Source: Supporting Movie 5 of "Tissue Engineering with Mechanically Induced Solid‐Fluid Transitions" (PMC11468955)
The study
The authors cast collagen type I gels covered with MDCK II epithelial cells in small moulds, and test whether moulding, cutting, joining or locally killing cells can be used to set the shape of these microtissues.

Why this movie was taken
It belongs to the experiments in which cells in a chosen region are killed with light. Tissues are treated with Blebbistatin, which becomes phototoxic under blue light (460 nm), and a patch at the central boundary of the tissue is illuminated using a micromirror device. The related text combines this with Tgf-β1, a growth factor used to induce epithelial-to-mesenchymal transition; the movie's own caption does not say whether it was added here. The single greyscale channel appears to be the fluorescently labelled collagen gel (Alexa Fluor 647), so cells are not directly shown. The imaging is probably light-sheet, one image every 30 min; the printed clock (read as h:min) runs from 00:00 to 15:30. Scale bar 100 µm. The illuminated patch is not marked in the first or last frame.

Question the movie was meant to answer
What happens to the collagen gel and the overall tissue shape, and where, after cells in one region are killed?

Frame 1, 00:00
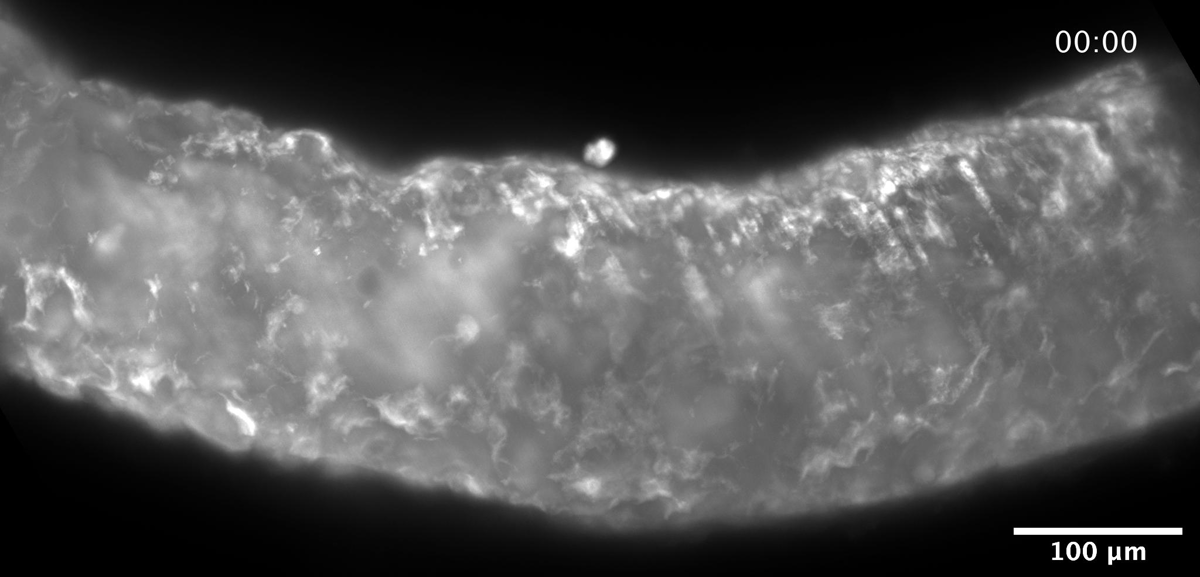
This microtissue is a collagen I gel, normally soft and passive, covered by MDCK II epithelial cells. The cells grip the fibres through integrins and pull on them with actomyosin, so the tissue's shape should reflect a balance between cell-generated tension and the gel's resistance. Cells can also remodel collagen lastingly, by bundling fibres or digesting them, and that part of the shape would outlast the force that made it. Blebbistatin inhibits non-muscle myosin II, so contractility is probably already reduced; under blue light the drug also becomes toxic, which lets the authors remove cells from one central patch of the boundary. The test is whether the gel there springs back, stays put, or is deformed by surviving neighbours.

At the start the tissue is a continuous curved band about 200 µm thick, with no gap or sharp local kink. Its collagen is already uneven: dense, bright matrix lines much of the concave margin, with streaks running obliquely from it into the gel, while curled strands lie toward the convex side. This pattern suggests that cells have compacted and aligned the fibres, although casting could contribute. Only collagen is labelled, so neither the cells' positions nor their survival can be read directly, and any Tgf-β1-induced transition is equally hidden.

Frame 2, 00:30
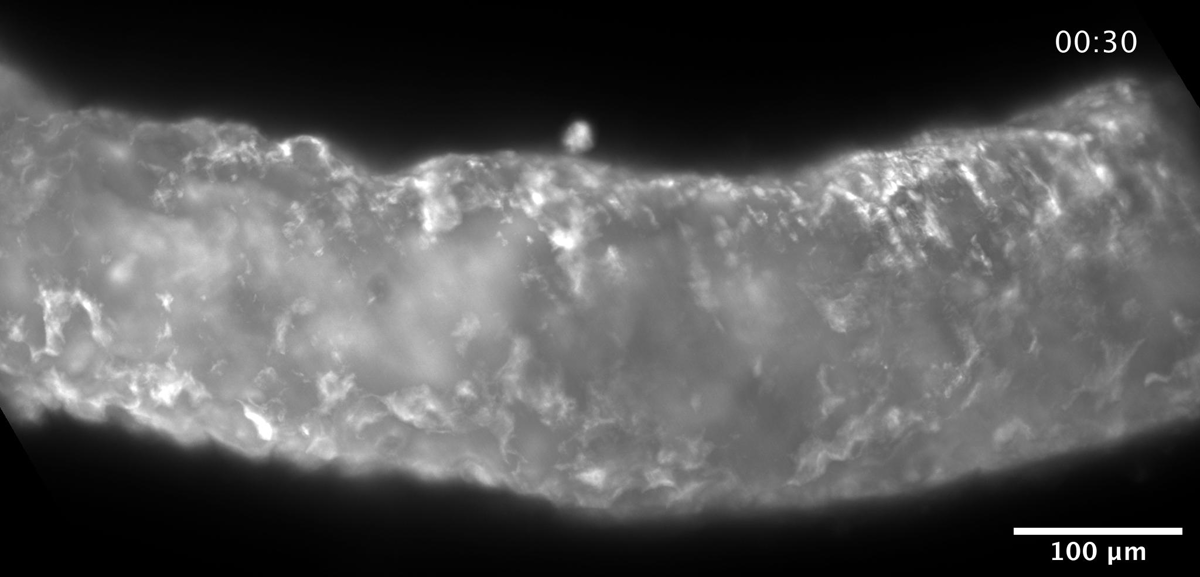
The tissue has begun to unbend, as if the tension holding its curve had changed. Both arms swing toward the convex side, the left one by roughly 15 µm and the right by only a few, while mid-span collagen shifts a few micrometres the other way. Opposite movements along one band argue against simple stage drift. In the left arm, collagen near the convex edge moves about 14 µm toward the centre, whereas strands at the concave margin hardly move along the band. Overall the convex side shortens by nearly 4% while the concave side keeps its length to within 1%.

Recoil of stretched concave matrix alone should have lengthened that side, so cells on the convex side are probably pulling it in, perhaps against a concave side that has lost some of its own pull through Blebbistatin or local death. The arch-shaped strands and bundles remain recognisable and mid-span thickness is unchanged, so the gel is bending rather than being digested or torn. The compacted collagen along the mid-span concave margin dims by over a tenth and loses fine texture, while both arms keep theirs; released tension could do this, but so could that stretch tipping out of focus.

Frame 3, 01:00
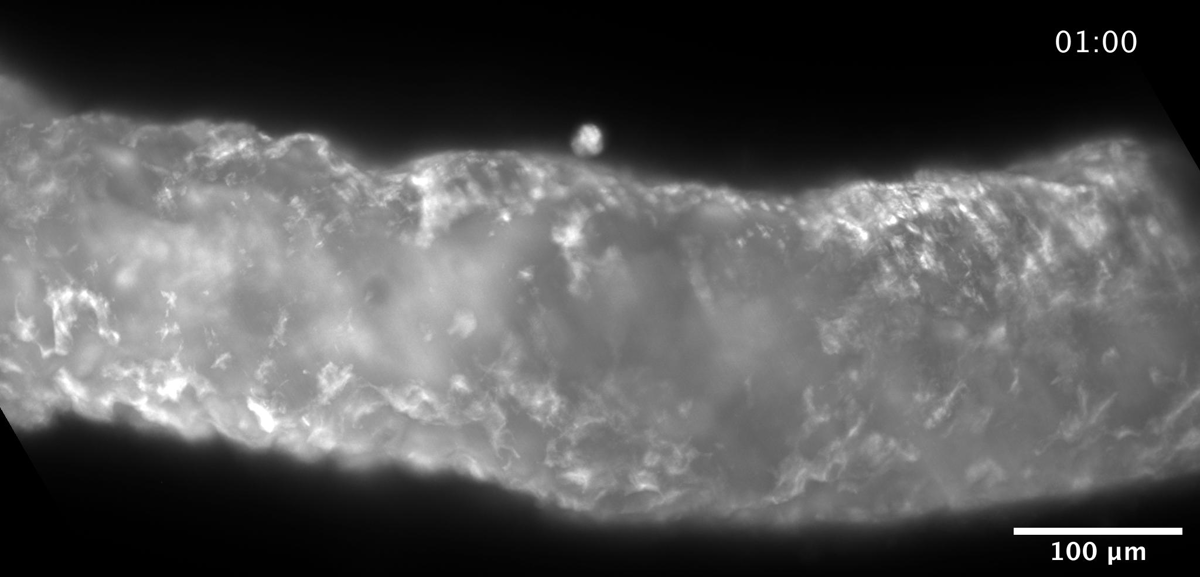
The tissue keeps unbending, but the movement has now shifted to the right arm, which swings about 30 µm toward the convex side while the left arm stays almost still. Displacement grows steadily with distance from mid-span, which moves only a few micrometres, so the band is rotating about its central region rather than drifting or tilting as a rigid piece. Both margins of the right arm travel together, with little change in thickness, so the gel is again bending as a solid sheet.

About 1 µm per minute across so much matrix suggests changing tension rather than collagen digestion. The convex side shortens by another 3% or so while the concave side again keeps its length, so contraction along the convex side explains the motion better than release of the concave side alone. The arms moving at different times could mean tension changes unevenly along the tissue. The oblique collagen streaks below the right arm's concave margin persist and are carried with it, so compaction there has not been erased. Along the mid-span concave margin the dense collagen keeps dimming and losing texture, while strands on the convex side opposite stay sharp. That is not a general loss of focus, although a local tilt is possible. No tear or indentation marks a killed patch.

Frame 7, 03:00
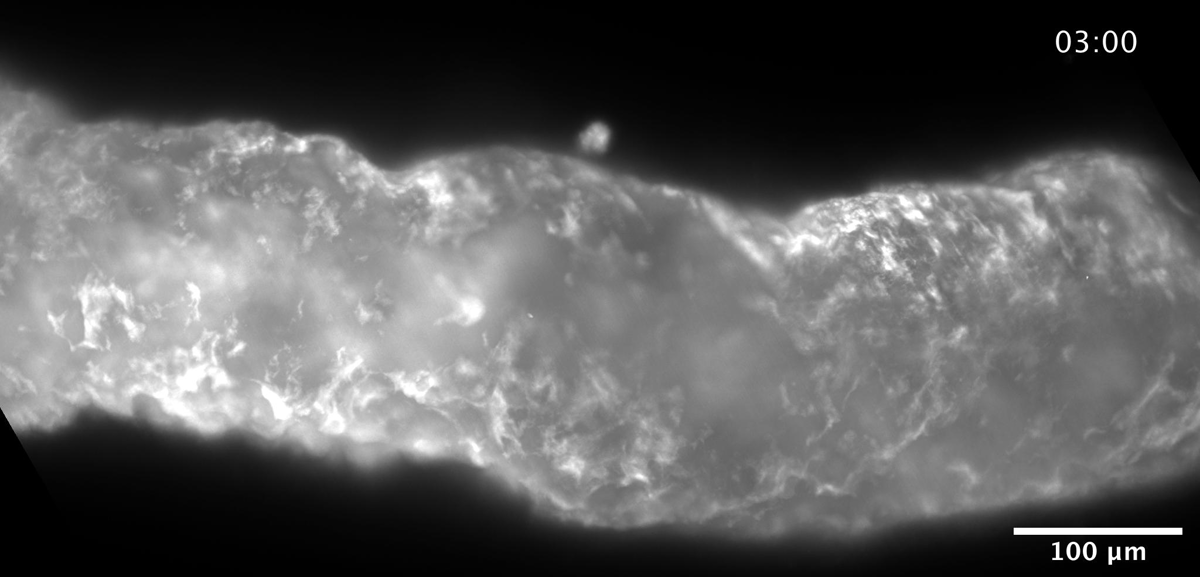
The tissue reaches its straightest form between 01:30 and 02:00 and then starts to fold back, creasing where the converging collagen meets. The arms open another 4° or so, then close by about 5° between 02:00 and 03:00. Streaked matrix in the right arm's concave margin travels about 20-25 µm toward mid-span, while the arch-shaped strands of the left arm move about 15 µm the opposite way. The side that shortens has changed: convex shortening slows almost to a stop by 02:00, while the concave side loses about 9% of its length over the two hours. Right of centre, the concave margin sinks into a sharp notch, with a straight, bright collagen line running into the gel beside it by 03:00. A shallower notch deepens on the left, leaving a rounded bulge about 200 µm wide between them.

Surviving cells are probably contracting along the concave side of both arms and gathering the gel, which creases beside a stretch that does not gather. Matrix next to both notches is bright and dense, whereas the margin of the bulge has dimmed and lost most of its fine fibres. The authors' caption reads the creases as local collagen compaction on both sides of the illuminated area, which would make the bulge the killed patch; no label here shows dead cells. The bright line could be a surface fold seen edge-on or fibres aligned by tension.

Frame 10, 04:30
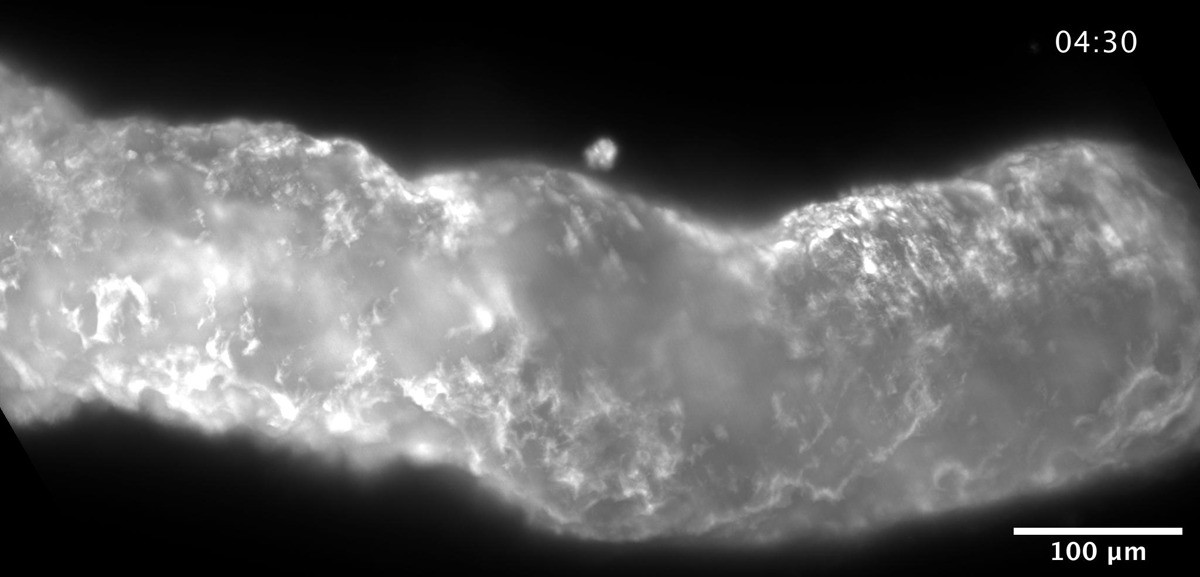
The tissue keeps folding toward the concave side, with mid-span as the hinge: the arms close by another 6° in an hour and a half. Central collagen, including the bulge, sinks by up to 10 µm toward the convex side while the far right arm goes on tipping back from its earlier swing. At the concave margin, matrix from both arms still converges, by roughly 11-14 µm, but near the convex edge it moves only a few micrometres. Mid-span thickness falls only slightly, so the gel is being folded rather than digested.

Surviving cells are probably still pulling along the concave side, which is now almost the only side that shortens. The right notch opens from a sharp crease into a broad saddle, and its straight collagen line flattens into the margin. That favours a surface fold over a tension-aligned bundle, though a focus shift could contribute. The bulge is sinking rather than expanding, which weakens the idea that killing simply released it from tension; compression between two contracting arms fits better. Dense streaks persist in the right arm beside the notch, while the bulge, the probable killed patch, stays poor in sharp fibres.

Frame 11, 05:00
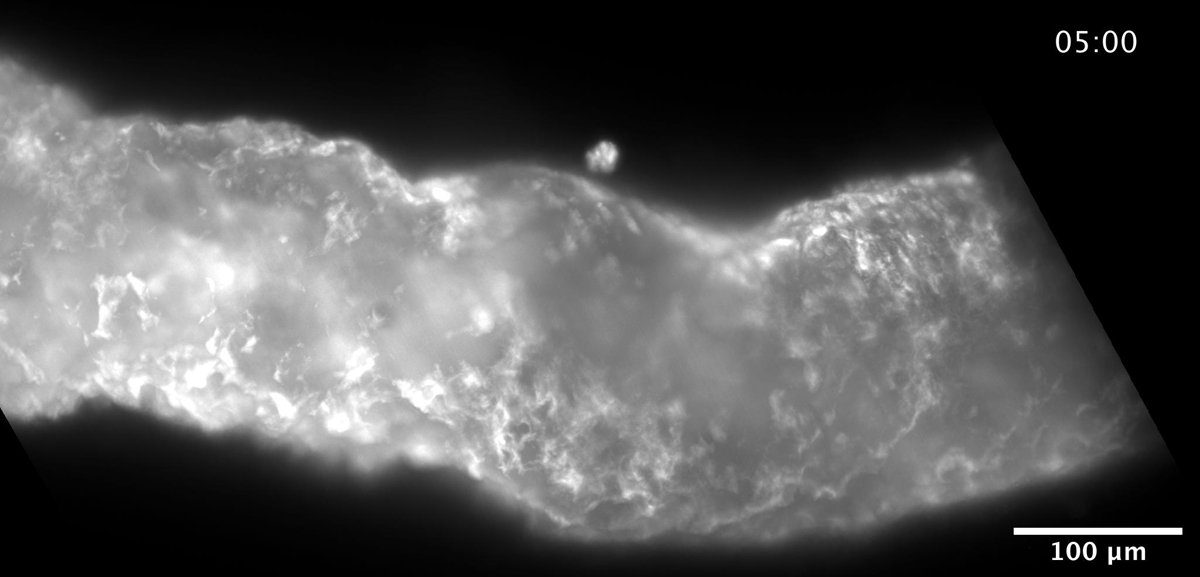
The tissue goes on folding, with no sign yet that cell pull and the gel's resistance have balanced. In this half hour the arms close by roughly 2-3°, at least as fast as over the preceding hour and a half. The concave side shortens by another 5 µm or so while the convex side keeps its length, and the bulge sinks about 2 µm, so the pattern is unchanged: cells along the concave side probably pull the arms together over the central hinge. The right arm tips a few micrometres further toward the concave side, along both margins. The far end of that arm is cut off by a change in the imaged field, so its loss is neither retraction nor tissue damage, and the arm's tip can no longer be followed.

In the left arm the collagen arch looks thinner along its top, while its surroundings barely shift. Much of the image softens in the same frame, so a change of focal plane is more likely than fibre rupture or digestion within half an hour. The right arm's dense oblique streaks persist, consistent with lasting compaction, and nothing recoils in the bulge between the creases.

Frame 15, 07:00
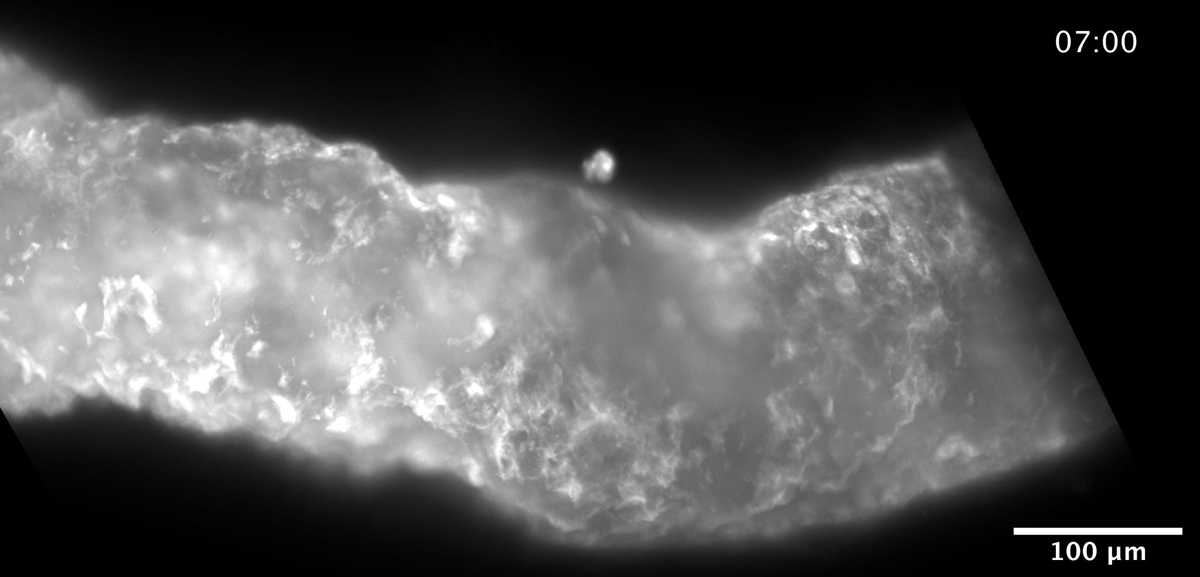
The tissue folds further at mid-span and then nearly pauses. The arms close by about 3° up to 06:00 but by only about 1° over the next hour, as the concave side stops shortening. Collagen near the right arm's convex edge lifts 12-14 µm in all, most of it in the first hour, while dense matrix at its concave margin moves about 7 µm inward. The left arm barely shifts. This rotation fits surviving cells pulling along the concave side, although lost tension on the convex side could contribute. The pause means that pull and the gel's resistance are close to balance for now. The bulge sinks several micrometres and flattens toward the notches, again unlike matrix expanding after release.

In the right arm's compacted collagen, a round, collagen-free gap about 10 µm wide becomes clearer. It is cell-sized, so a cell may occupy it or have left it, but a focus shift could also reveal a pre-existing pore. The left arm's collagen arch is thick and continuous again, supporting a focus change at 05:00 rather than loss of fibres. The hinge coincides with the bulge between the creases, but nothing marks dead cells there.

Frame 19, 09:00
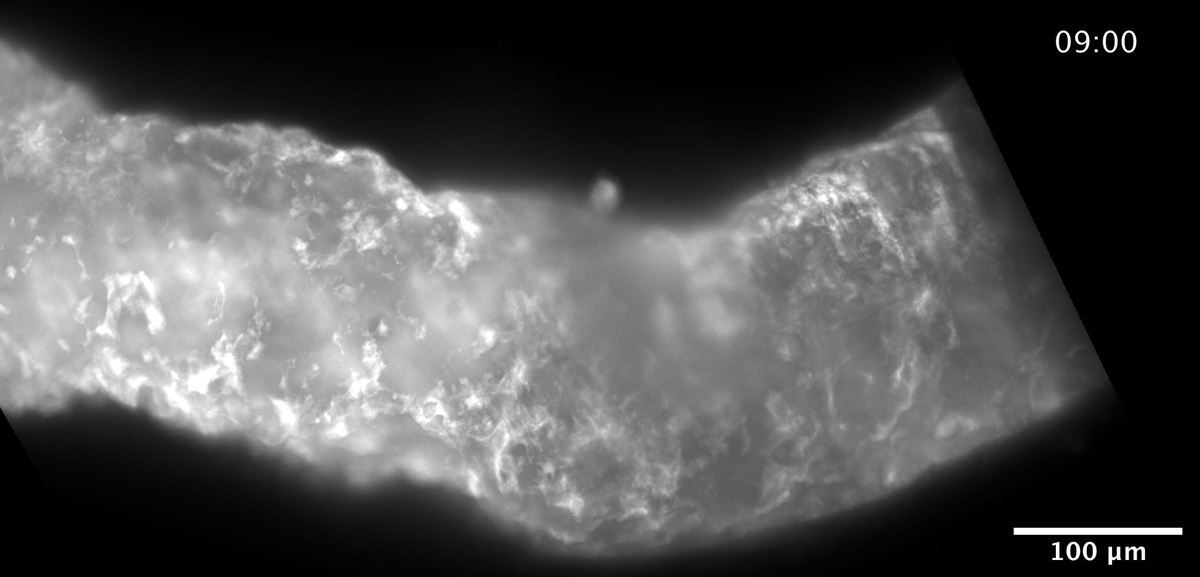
The right arm's fold toward the concave side has sped up. Collagen near its visible end lifts about 25 µm in two hours, against roughly 10 µm before, while matrix nearer mid-span lifts less and the convex side beneath the hinge sinks several micrometres. Purely passive recoil should slow with time, so surviving cells are probably contracting actively. Blebbistatin can lose activity under blue light, so recovering myosin is one guess; a softening hinge is another.

The bulge has nearly flattened, and the two notches merge into one broad concavity. Compression between the arms, which I favoured earlier, should have made it bulge further; a margin drawn taut by cells fits better, although the area is poorly focused.

In the right arm, compacted collagen gathers into longer oblique bands, suggesting tension-driven alignment, though focus may help. The round gap persists and moves with its surrounding fibres, so it is a real pore, whether cell-filled or empty. The left arm barely moves.

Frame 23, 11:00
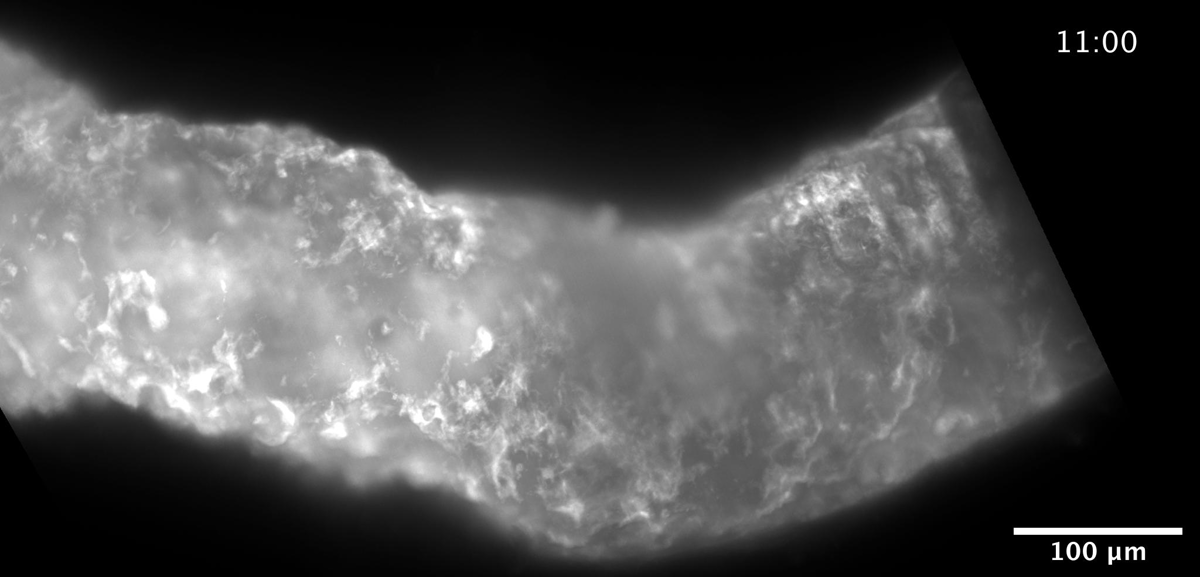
The tissue keeps folding at its mid-span hinge, but more slowly: collagen at the visible end of the right arm's convex edge lifts only about 8 µm in two hours. Cell pull is probably approaching the gel's bending resistance again. The left arm holds still and mid-span thickness barely changes. The concave margin sinks slightly and now meets the right arm at a clearer angle, which fits a localised hinge but does not show that its cells are dead.

A small collagen-bearing body protruding from this margin drops about 15 µm, mostly within the first hour, and remains as a blurred bump. It could be a shed cell carrying labelled matrix or a gel fragment, drawn in or rolling out of focus as the gel folds. Nearby fibres also fade, so matrix loss cannot be inferred.

The right arm's compacted collagen persists but looks patchier, weakening my 09:00 suggestion of growing alignment. In the left arm, cell-sized round gaps persist, one holding a bright collagen clump, so cells may occupy them.

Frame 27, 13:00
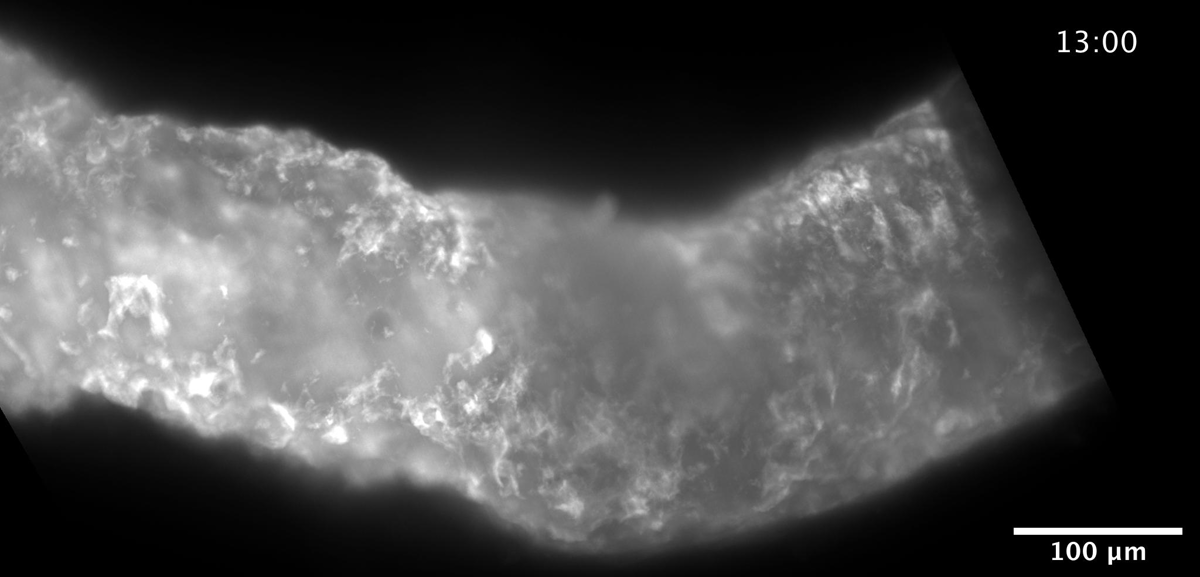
The tissue has stopped folding and relaxes slightly, so cell pull has probably fallen to, or just below, the gel's resistance. The fold still creeps forward until 11:30 and then opens by about 1.5°. Collagen near the visible end of the right arm's convex edge settles back by 2-4 µm, and mid-span shifts a few micrometres toward the concave side. This small, opposite motion suggests slight unbending rather than drift, although about half of it arrives in the single step to 12:00, when the focal plane also changes across the tissue. Weaker contraction is possible, as is slow rearrangement of fibres after loading. Most of the bend remains: collagen may have become set in this shape, or cells may still be holding it, and shape alone cannot separate the two.

In the left arm, the round gap that held a collagen clump becomes clearer and wider, about 15 µm, mainly by 12:00, while its clump shrinks. A round gap of similar size was already present there at 00:00, and nearby fibres change at the same moment, so a focus change explains this better than a cell clearing matrix around itself. The hinge neither tears nor thins further.

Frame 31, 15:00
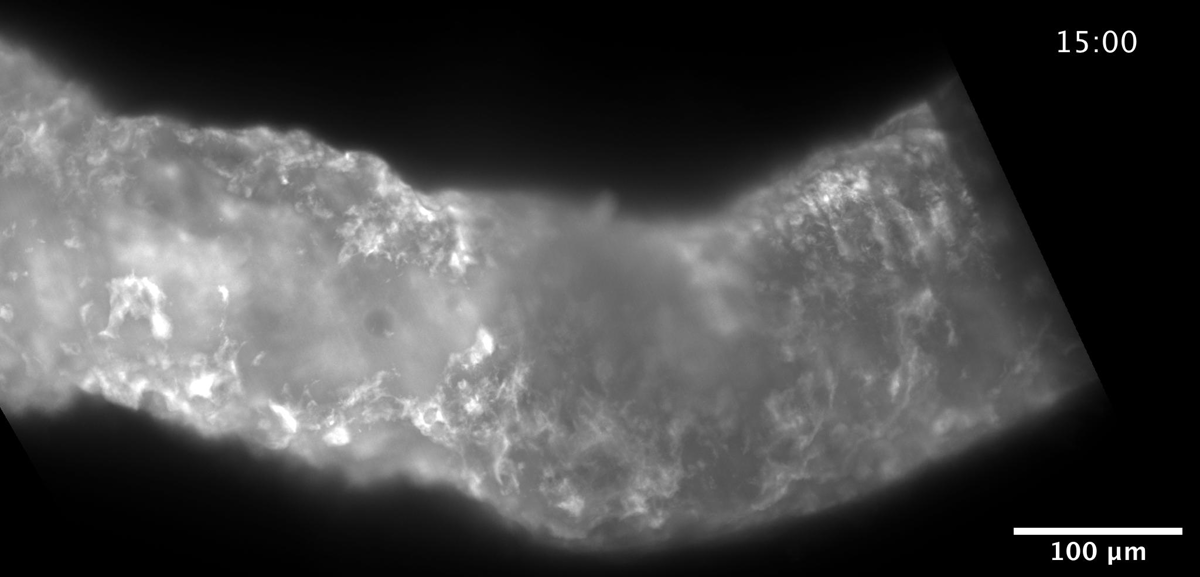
The tissue has settled into its bent shape. Over these two hours both arms, the mid-span hinge and the margins stay within a few micrometres of their positions, so the slight unbending I noted at 13:00 did not grow into a sustained relaxation. Cell pull and the gel's resistance probably now balance, or remodelled collagen carries the shape with little help from cells. A still tissue cannot tell these apart; removing the remaining cell force would.

The hinge's concave margin stays smooth and hazy, without the dense, compacted collagen seen along the same margin in both arms. That is what one might expect if cells there had died and stopped gathering matrix, but poor focus at mid-span could also hide fibres.

In the left arm, the round gap does not widen further, while its clump and nearby specks only blur. This supports a focus change over continued clearing by a cell.

